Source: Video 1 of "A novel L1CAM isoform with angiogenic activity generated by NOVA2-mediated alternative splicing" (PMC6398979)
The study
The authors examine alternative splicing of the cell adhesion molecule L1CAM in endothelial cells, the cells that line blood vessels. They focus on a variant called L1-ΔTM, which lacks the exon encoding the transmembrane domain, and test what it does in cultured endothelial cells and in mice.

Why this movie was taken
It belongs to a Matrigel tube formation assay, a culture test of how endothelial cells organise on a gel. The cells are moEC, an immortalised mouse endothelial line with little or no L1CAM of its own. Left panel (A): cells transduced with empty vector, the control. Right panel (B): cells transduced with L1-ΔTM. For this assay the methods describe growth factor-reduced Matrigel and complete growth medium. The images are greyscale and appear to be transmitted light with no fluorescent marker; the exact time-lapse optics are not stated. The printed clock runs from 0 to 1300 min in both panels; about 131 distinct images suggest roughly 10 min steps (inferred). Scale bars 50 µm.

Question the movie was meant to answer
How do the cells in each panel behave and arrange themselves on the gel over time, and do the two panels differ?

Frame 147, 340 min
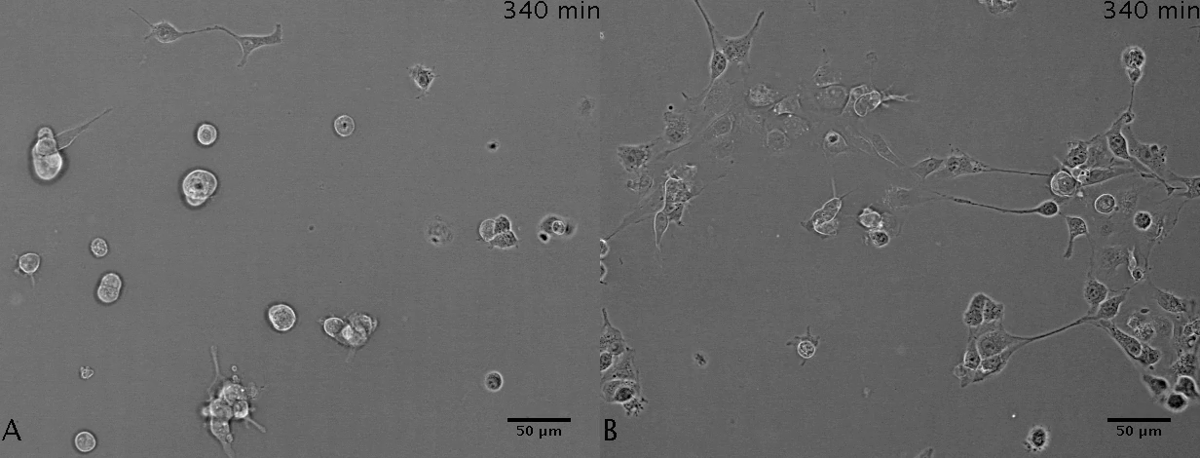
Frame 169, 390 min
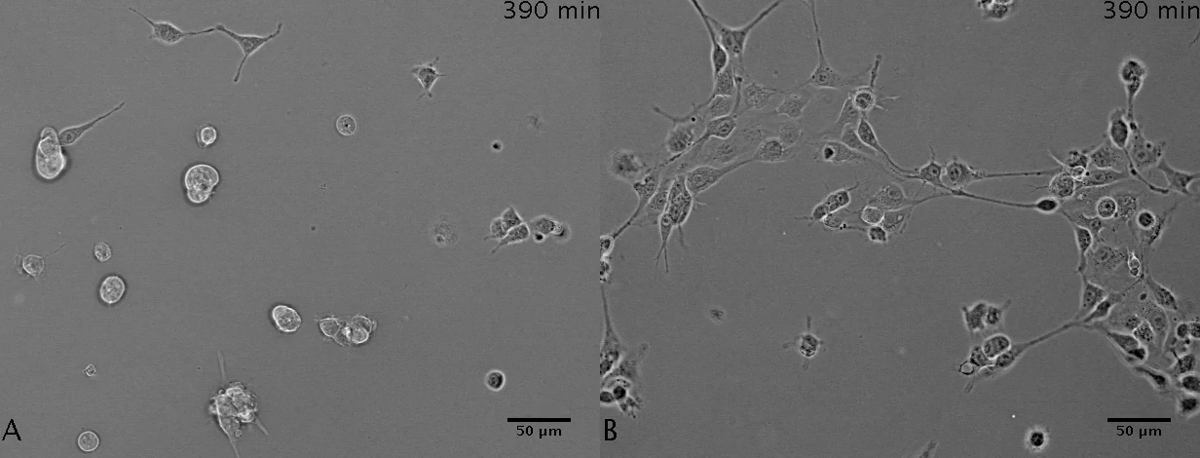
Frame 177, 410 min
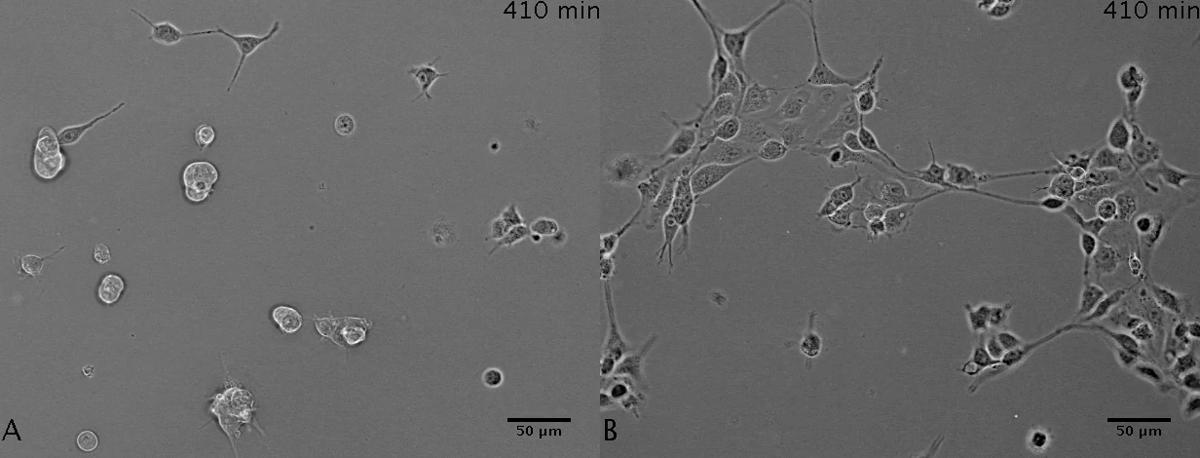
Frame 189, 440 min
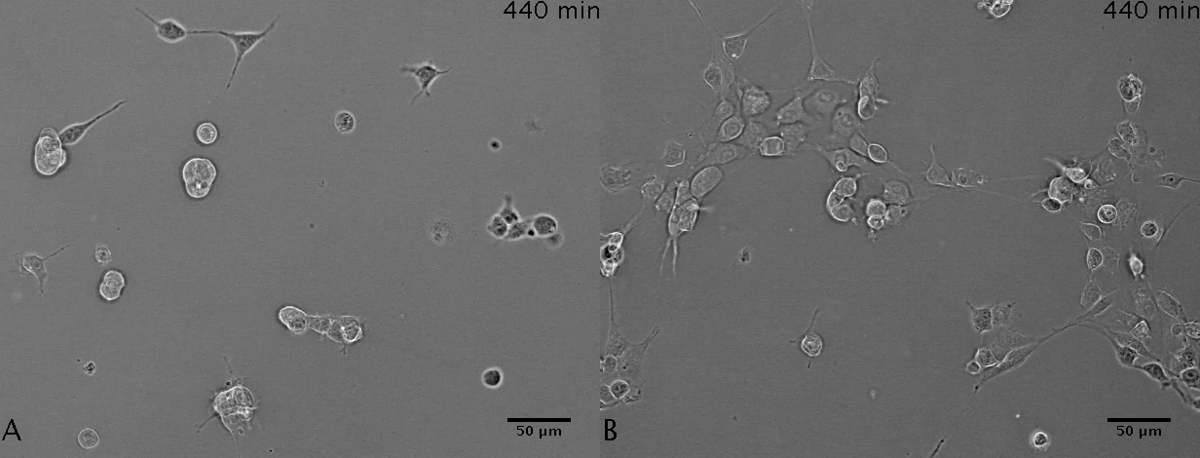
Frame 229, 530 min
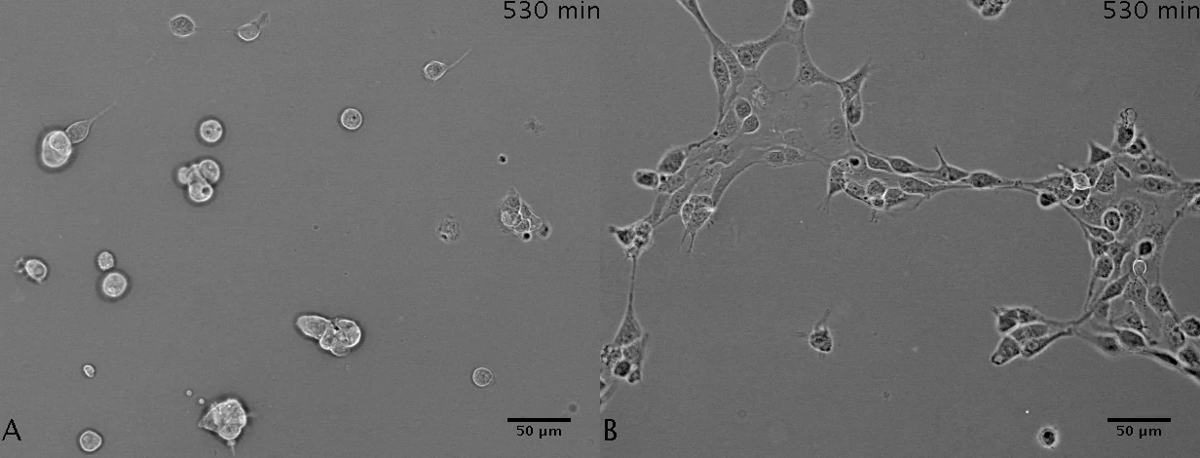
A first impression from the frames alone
A hair-thin tether survives rounding of both control cells and shortens until they touch. Seen: the pair is joined by a thin process from about 280 min. Both cells round up around 500-530 min, yet a fine tether remains through about 740 min, including when one partner becomes spherical and then two-lobed. The separation falls from roughly 70 µm (my rough scale-bar estimate at 340 min) to about 40 µm near 640 min and to contact by 800 min. Inference: the tether may carry tension and reel the cells together, so control cells can maintain and load a cell-cell link despite losing their hold on the gel. It could instead be a retraction fibre, a nanotube-like bridge, or a passive link while the cells creep. Persistence through a probable division makes it more informative than ordinary transient contact.

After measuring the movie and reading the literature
Thread joining two cells outlasts one cell's division
In the control culture, one pair of blood-vessel cells stays joined by a thin, straight, shortening thread as the cells round up, come together and one apparently divides; threads of this kind were already described in another endothelial line, and whether this one pulls the cells was not tested.

The tests that would show pulling (cutting the thread, measuring force, labelling membrane or actin) cannot be run on this movie, and the one mechanical prediction I could test mostly failed. If far anchors hold the cells apart, losing one should speed their approach. Of three such losses, only one (610-630 min) did so; at 470-490 and 490-510 the approach did not speed up. That mechanism is not claimed.

The observation itself is real, for 1 of 1 pair followed. Two control cells send out processes that meet at about 270-280 min in a kinked link. The link straightens, path over straight distance falling from about 1.1 to about 1.02 by 440 min, and stays straight while it shortens. Body separation falls from 75 um at 340 min to 39 um at 640. Broad contact comes at about 880-940, later than first reported. The fastest fall, 12 um at 610-640, holds in 9 of 9 segmentation settings. It coincides both with the right cell losing its last far process and with the left cell rounding for an apparent division, so its cause cannot be assigned. The left cell is a figure-of-eight at 680 min and two cells afterwards; the near one is drawn to a cone towards the thread. The thread beats empty background at 17 of 17 times, but another test missed it at 670 and 680, so a brief break is possible.

A second control cell was drawn onto a cluster by its process between about 180 and 290 min, with its far process still out. One unlinked pair kept its spacing, a weak control. Against a need for the thread: an unlinked cell also withdrew its tail, and a panel B cell whose link vanished still joined its neighbours. I put tension contributing to the approach at about 65%, by inference.

The source paper uses the video only to show tube formation, and its figures count tubes; its primer supplement is irrelevant. PMC4476149 had already described endothelial bridges under tension that straighten when a mid-bridge anchor lets go and last through mitosis. What is left is one moEC example on Matrigel in which such a bridge shortens as the cells come together around a division. No difference between panels can be drawn: panel B also forms straight links. Cutting the thread at about 560 min, when it is straight and clear, would decide.

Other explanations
1. Passive link while cells creep or the gel carries them, about 25%. For: gel mark shifts; 1 of 1 panel B cell that lost its link still joined neighbours; 2 of 3 far-process losses gave no faster approach. Against: straight thread during shortening; one unlinked pair held its spacing.
2. Each cell simply withdraws its own process. For: 1 of 1 unlinked tailed cell shortened its tail from 43-44 um at 930-960 to 21 um at 1080. Retraction therefore needs no partner; in a linked pair it would still pull, so this merges with the main explanation.
3. Mitotic rounding alone drew the left cell in at 610-640. One event, coincident with the right cell's last far-process loss; not separable.
4. Open-ended tunnelling nanotube: cannot be tested in transmitted light; about 10%.
5. Thread broke and re-formed at 660-680: about 15%.
6. Midbody bridge from an earlier division: rejected, the processes are seen to meet.
7. Focus, drift or segmentation artefact: rejected for the approach (9 of 9 settings; separation is relative).
(Items 3-5 are not exclusive of 1 or the main explanation.)

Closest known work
Nearest: PMC4476149 (opened), bridges between HMEC-1 endothelial cells. Same: under tension; straighten when a mid-bridge anchor detaches; often present and stable through mitosis, with moving granules; likened to retraction fibres. Left as new: one bridge that shortens while the cells come together around a division, in moEC on Matrigel; the passages read there do not report that.
PMC9551289 (opened): HEK293 nanotubes are elastic and under tension, N-cadherin at the end.
PMC6327038 (opened): endothelial networks on Matrigel and fibres need actomyosin force, discussed mainly as acting through matrix.
PMC7619237 (opened): endothelial cells in 2D round in mitosis and highly elongated ones retract more; not about links to a partner.
PMC7521479 and PMC4133044 (abstracts only): retraction fibres as spindle cues; matrix mechanics of endothelial pairs.

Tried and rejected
Far-anchor release: tested on all three far-process losses, fits 1 of 3; dropped as a mechanism. Gel-mark drift correction unreliable after about 600 min. Segmentation merged the cells from 740 min, so no separation is quoted after 730. Path-tracing ridge test lost the thread at 670-680; line test found it. Kymograph did not resolve the bead. One tail measurement (570 min) picked the wrong tip. The far-tip readout for the second control cell uses the largest bright mask, so only its persistence, seen also by eye in a check, is used. Ten searches found no report of a bridge reeling endothelial cells together through a division; the search was limited.

